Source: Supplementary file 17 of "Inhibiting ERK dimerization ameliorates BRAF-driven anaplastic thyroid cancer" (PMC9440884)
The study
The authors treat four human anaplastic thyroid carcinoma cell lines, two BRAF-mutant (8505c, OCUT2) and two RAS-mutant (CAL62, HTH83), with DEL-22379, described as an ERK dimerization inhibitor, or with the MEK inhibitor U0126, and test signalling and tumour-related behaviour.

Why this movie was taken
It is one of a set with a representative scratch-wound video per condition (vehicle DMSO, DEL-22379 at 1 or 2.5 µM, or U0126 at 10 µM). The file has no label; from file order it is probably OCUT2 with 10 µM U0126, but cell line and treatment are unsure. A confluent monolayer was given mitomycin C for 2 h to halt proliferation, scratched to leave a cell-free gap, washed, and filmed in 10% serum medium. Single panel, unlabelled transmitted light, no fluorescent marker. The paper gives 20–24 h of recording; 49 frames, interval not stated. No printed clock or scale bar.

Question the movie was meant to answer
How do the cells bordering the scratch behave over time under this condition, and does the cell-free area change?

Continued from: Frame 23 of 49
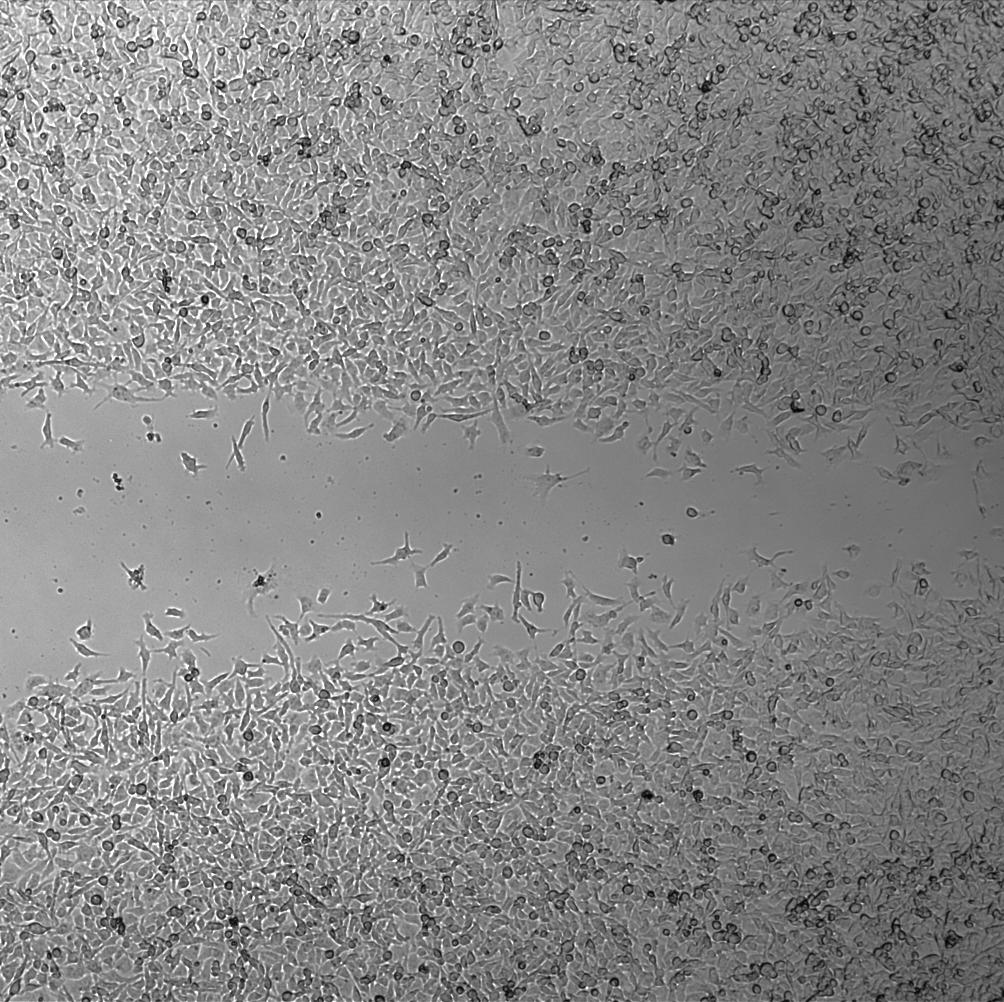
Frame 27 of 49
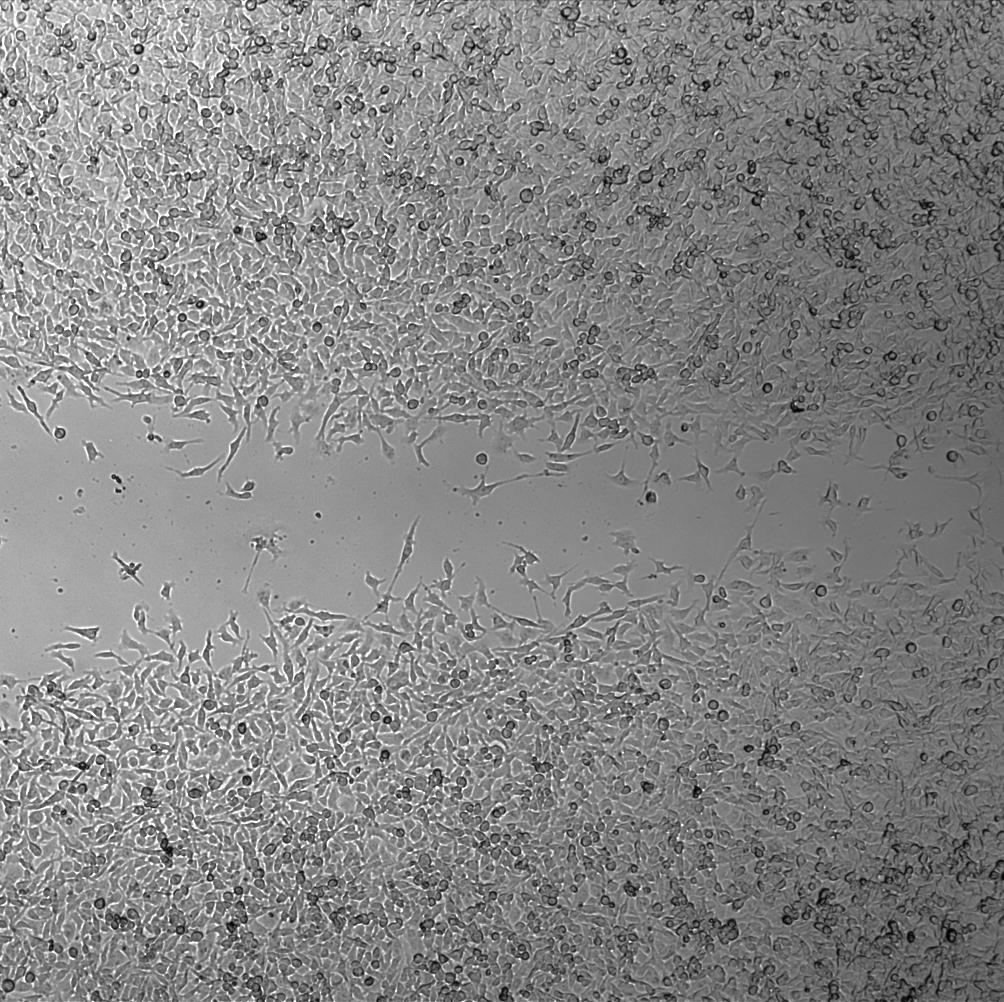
A scout ahead of the upper sheet probably divided here, and it was not alone. It rounded up, became two-lobed without moving, and gave way to a close pair that re-spread as two separate spindle cells, within about 1.5 h if the recording spans 20–24 h. Near the lower front, two more cells rounded and became tight pairs. This comes about half-way through the movie, late for cells simply finishing G2, so slow release from a checkpoint or an incomplete mitomycin C block is likelier. A nearby upper scout also rounded up, but an elongated cell arrived beside it, so contact explains that pair.

Migration still dominates closure. Lower-front cells stretch far across the gap on long tails, and scouts from the two sides come within about a cell length of each other in the narrower stretch, while each sheet gains one to two cell diameters. The debris-carrying cell hauls its clump toward mid-wound, which favours adhesive attachment or engulfment over a passing touch.

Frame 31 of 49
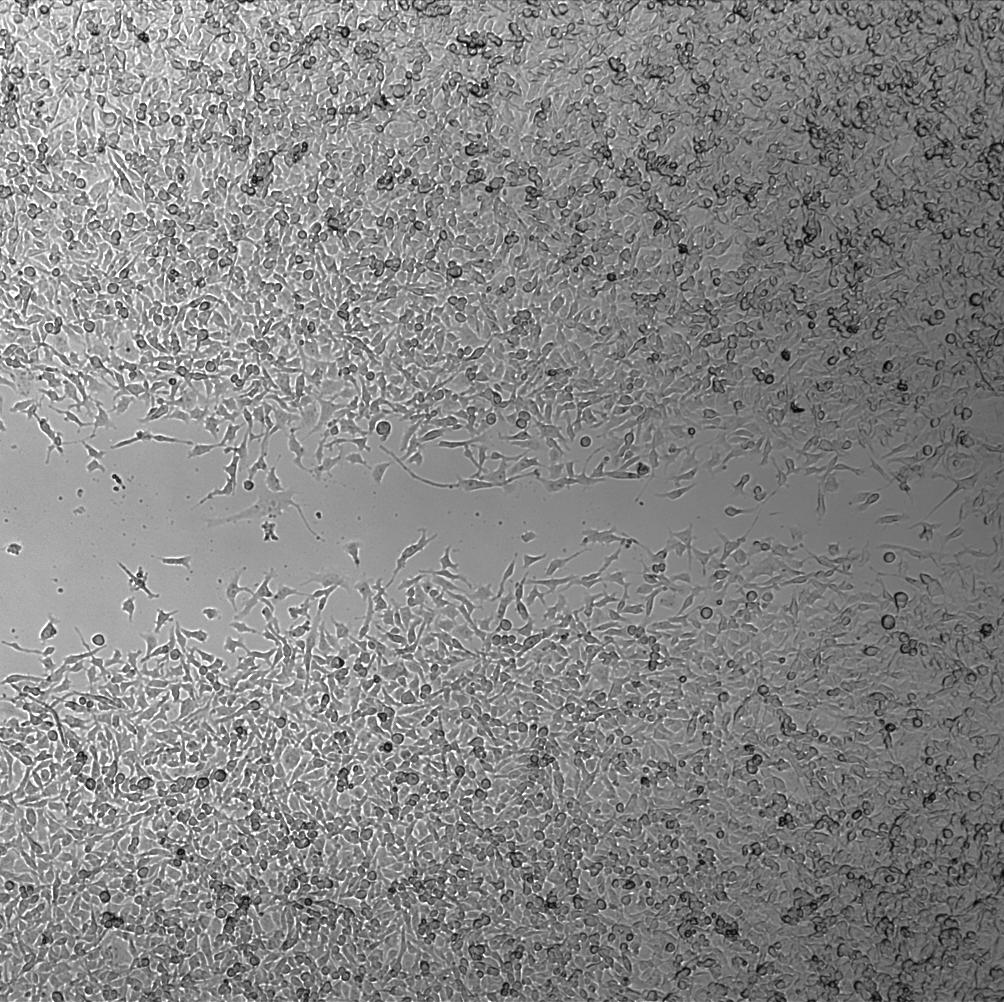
The migrating cells have nearly linked the two sides at the narrower end of the wound, where opposing scouts now intermingle. The dense margins gain about three cell diameters on average in roughly 2 h (if the recording spans 20–24 h), less at the widest end, because followers fill in among the scouts. Elsewhere a clear strip remains.

The debris-carrying cell first spreads into a broad, thin fan, then moves toward the upper scouts as its clump stops and separates behind it. Strong Rac–Arp2/3-driven spreading, followed by loss of adhesion to the clump, would explain this. The release weakens engulfment as an explanation and favours surface attachment.

Along the upper front, elongated cells line up end to end parallel to the margin, with a long, thin process joining the row. They may be following one another or tethered by slow rear release; either way, this motion adds little closure.

One rounded scout stays compact without visibly dividing or re-spreading, so it may be dying or poorly attached. If MEK is inhibited, protrusion and spreading clearly persist.

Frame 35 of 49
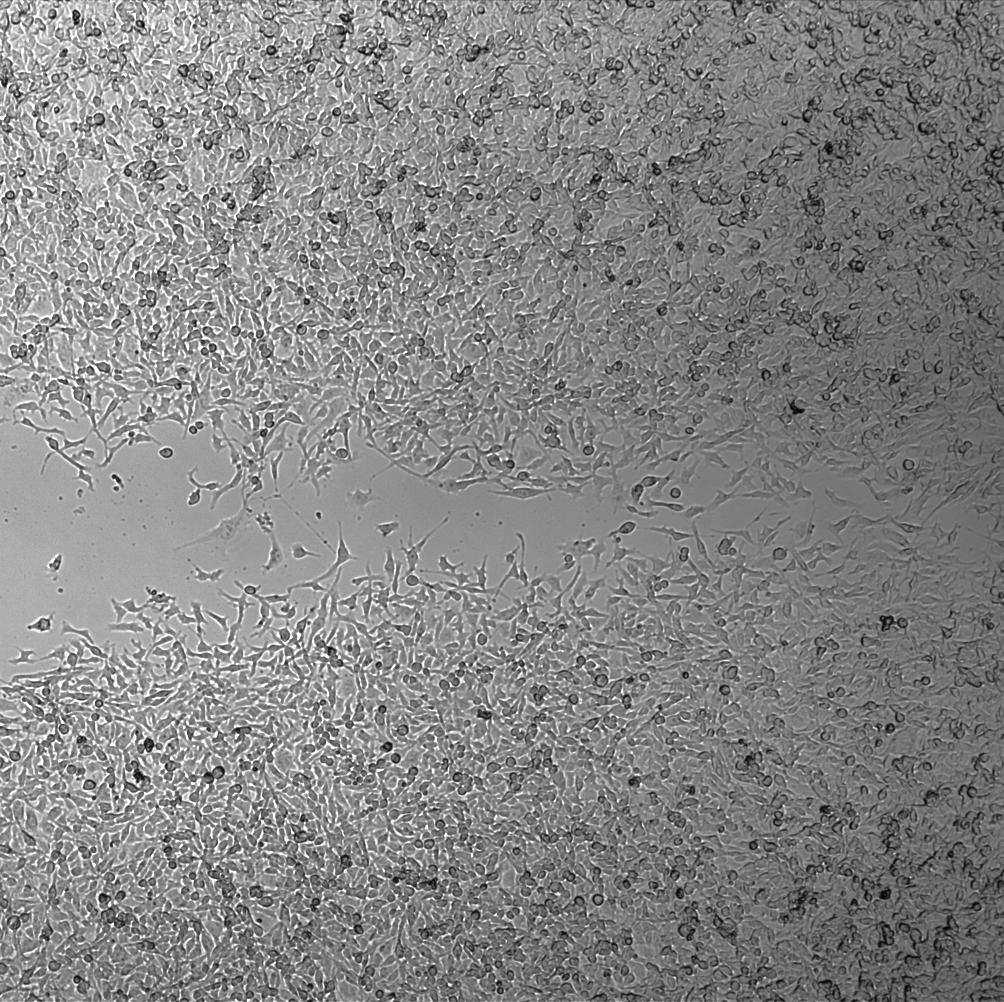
Opposing migrating cells now intermingle along more of the narrower stretch, and the linked zone has spread toward mid-wound, although a clear strip remains elsewhere. Each sheet gains roughly a cell diameter in about 2 h (if the recording spans 20–24 h). Along the upper front, followers have filled in behind the end-to-end row, making it part of the new margin, so motion that looked unproductive did help closure. Lower-front cells send long, narrow processes across the gap.

The former debris carrier reverses: it stretches into a thin, broad-ended cell pointing back into the wound, while its clump stays behind. Rac activity has probably shifted to a new front, perhaps after contact with the upper scouts.

The rounded scout stays compact and in place, which still fits a dying or poorly attached cell. A spindle cell beside it became two small round bodies, so that three briefly stood in a row, and these then flattened on either side of it; the neighbour, not the rounded scout, probably divided. Another upper scout left the margin as a teardrop and abruptly rounded up, from detachment or mitotic entry.

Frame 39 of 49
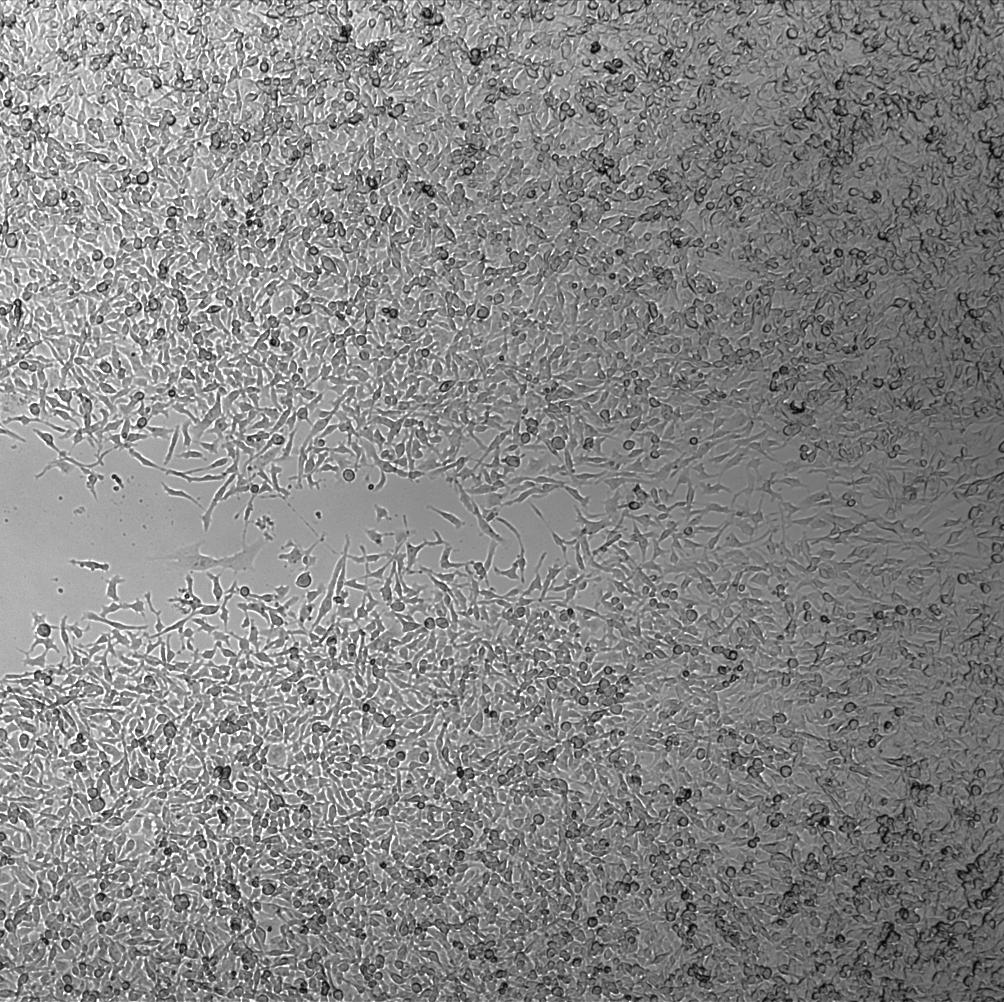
Single migrating cells now connect the two sides across mid-wound. Upper and lower spindle cells mingle where a clear strip ran in the previous frame, and followers thicken the older linked zone. The widest stretch remains open, with each margin there gaining about two cell diameters in roughly 2 h (if the recording spans 20–24 h). Upper-border cells still stretch into end-to-end rows along the edge, probably guided by neighbours more than by open space.

Late division is now well supported. The upper scout that rounded up turned two-lobed in place and then became two bodies beginning to flatten, and a flat mid-gap cell became an equal round pair that opened into two small spread cells. A larger mid-wound cell rounded and formed several lobes before re-spreading, possibly an abnormal, multipolar division. Mitomycin C probably left some cells cycling; their contribution to closure still looks minor beside migration.

The former debris carrier spreads again into a broad, thin sheet near the lower front, suggesting strong Rac–Arp2/3 activity. A compact body stranded in the open gap elongates and moves, so it was viable. If MEK is inhibited, spreading and crawling still persist this late.

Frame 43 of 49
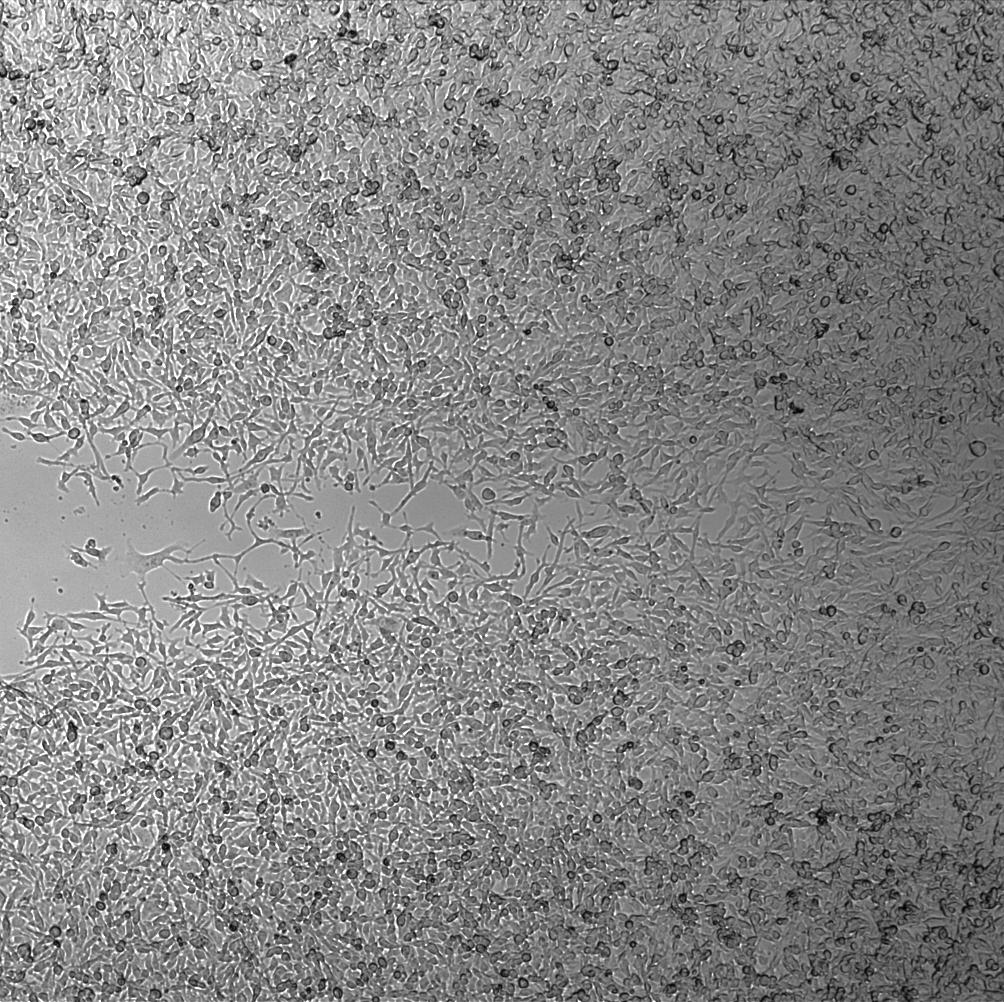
Closure continues through single-cell migration, and the wound is breaking up into pockets: contacts from both sides now hem in a bare patch near mid-wound, while the widest end stays open. The former debris carrier polarises strongly, keeping a broad, thin front as it crawls about a cell length over roughly 2 h (if the recording spans 20–24 h). A string of long, narrow cells stretches behind it. This may be brief follow-the-leader migration, but they head along the wound towards open substrate, so they narrow it only modestly.

The upper margin has become a mesh of branched cells around small bare holes. One long upper spindle held its reach into the gap for most of the interval, then shortened into a compact cell. Myosin contraction winning over Rac-driven extension, or rounding for mitosis, would produce this. At the lower edge another cell rounded up, became an equal pair and re-spread, so divisions continue.

In the open end, a second compact cell entered from beyond the field, crossed bare substrate and met the stranded one, so that pair came from an encounter, not division. If MEK is inhibited, strong leader-type polarity still survives.

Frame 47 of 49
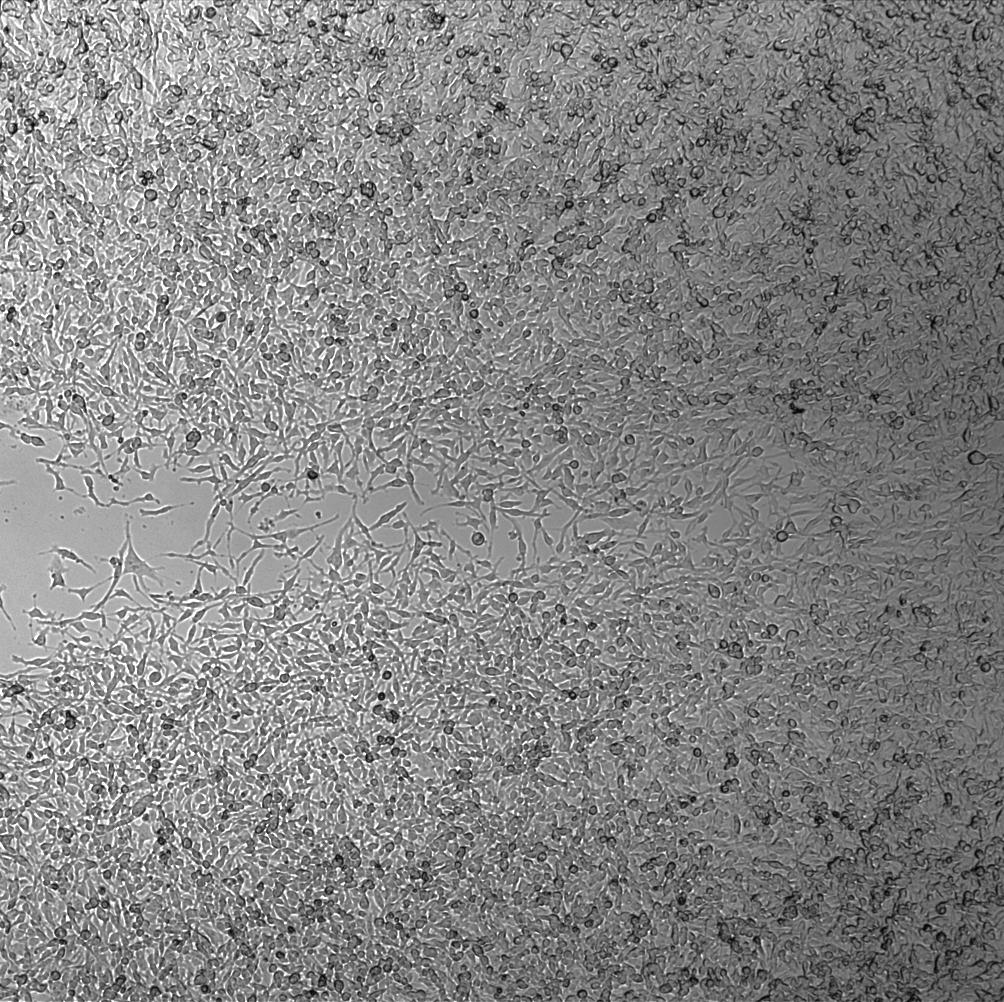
Closure is still driven by single migrating cells, and upper and lower spindles now mingle where the open end meets mid-wound, shrinking the neighbouring bare pocket. The widest end remains open, with about one to two cell diameters gained per margin in roughly 2 h (if the recording spans 20–24 h).

The former debris carrier loses its broad front and extends a narrow process toward the upper front, while the string behind it loosens into separate cells. Rac activity has probably moved to a new site, and the follow-the-leader arrangement was indeed brief. The pair that met in the open gap separates: one stays out as a spindle, and the other moves against the former carrier's flank, so both were viable and cells readily swap partners.

The long upper spindle that had become compact turns into a lobed cluster beside a neighbour, then into elongated cells, so it was probably rounding to divide. A much broader cell at this margin rounds up into a large sphere and bulges into unequal lobes, which could be mitosis or blebbing. Incomplete mitomycin C arrest looks likely, although migration still accounts for most closure. If MEK is inhibited, repolarisation persists to this late stage.

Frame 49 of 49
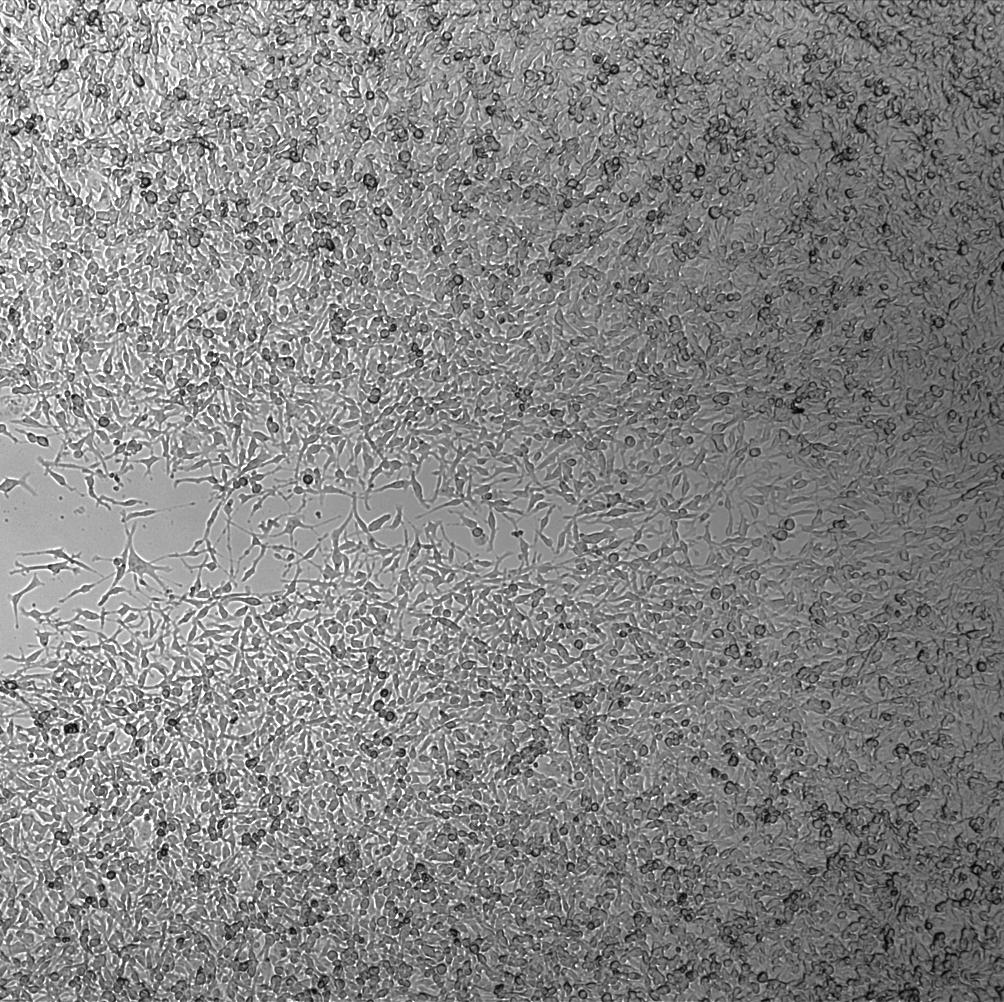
The movie ends with the wound nearly closed. Single cells bridge the narrower end and mid-wound, and only about 3% of the original bare area is left, mostly at the widest end. Over the last hour or so (if the recording spans 20–24 h), the margins barely move, but scouts keep crawling. One branched cell enters the open end from beyond the field. A cell that crawled out from the lower margin draws alongside the spindle left in the open end, and the two lie parallel, another sign that these cells pair up easily. The former debris carrier keeps its narrow process with little net advance.

The large upper-margin sphere re-flattens into what looks like one very broad cell with no visible daughters, so failed division or blebbing and recovery is likelier than completed division. A round cell in the mid-wound pocket split into two touching bodies, and one then began to flatten, probably a division.

Overall, weakly directed single-cell migration, with followers filling in behind, drove closure. If U0126 was present, it didn't abolish motility. In the first movie of this cell set, probably DMSO, about 12% of the gap is still open at the last frame, so no slowing is evident, with one field of each.

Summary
Scratching removed neighbours from two sheets of weakly cohesive, probably mesenchymal-like thyroid carcinoma cells, and the border cells crawled into the open space. Times assume 20–24 h of recording. At first, rounded cells re-spread and the ragged edges advanced together. By frame 11 (about 4–5 h), spindle and fan-shaped cells were leaving the lower edge, and the upper edge soon followed. From frame 18 to 31 (about 7–15 h), scouts explored the gap, often turning or pausing, while the dense margins advanced behind them by one to three cell diameters every 2 h or so. Their shapes suggest Rac-driven protrusion and myosin-driven rear retraction, neither measured here. Opposing scouts mingled at the narrower end by frame 31 and across mid-wound by frame 39 (about 16–19 h). At frame 49 an open pocket remained at the widest end. Contacts were brief and polarity was unstable, so closure came from many loosely directed cells plus steady advance of the sheets behind them. Divisions recurred from about frame 14 onward and a few cells probably died, with seemingly minor effect on closure.

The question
The movie answers the descriptive question clearly. Border cells spread, polarise, detach and migrate, and the cell-free area falls steadily: about a third is filled by frame 11, half by frames 17–18, nearly two-thirds by frame 23, about four-fifths by frame 31 and about 97% by frame 49. Closure is therefore almost, not fully, complete.

It answers the drug question only partly. The neighbouring files 14–17 show similar cells, and the cells look different in files 13 and 18, which supports one cell line per four files. If the first of the set is DMSO and this one is U0126, MEK inhibition did not visibly slow closure: the first movie is half closed at about frame 20 and 88% closed at the end. This is one field per condition, identities rest on file order, and ERK activity was not measured. In dermal fibroblasts, 10 µM U0126 also left scratch closure unchanged (PMC7529912), whereas in breast cancer cells it blocked EGF-driven chemotaxis (PMC11792999), so the effect depends on cell type and assay. Divisions mean migration may not be the only contributor.

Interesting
First, the end that closed earlier was only about 10% narrower at the start, yet its margins closed the distance about 1.5 times as fast up to frame 23. Denser, crowded sheets might push harder there. I am fairly sure of the difference, less of the cause, since illumination is uneven. Measure front speed against nuclear density, and vary seeding density.

Second, cells repeatedly rounded, became equal pairs and re-spread as two cells, for example in frames 12–15, 17–19, 24–27, 35–37 and 41–43. This could mean incomplete mitomycin arrest or checkpoint escape. I am fairly confident that several divided, but the rate inside the dense sheets is unknown. One large cell rounded late and re-flattened without visible daughters, perhaps a failed division. Track H2B-labelled nuclei and test EdU incorporation.

Third, one scout picked up the lobed remains of a probably apoptotic cell, spread into a thin fan, released them and repolarised repeatedly (frames 19–49). Adhesion to the remains or contact with other cells may reset its Rac-driven front. The behaviour is fairly clear, but it is one cell and the trigger is a guess. Image a Rac biosensor with labelled adhesions while adding coated beads or apoptotic bodies.

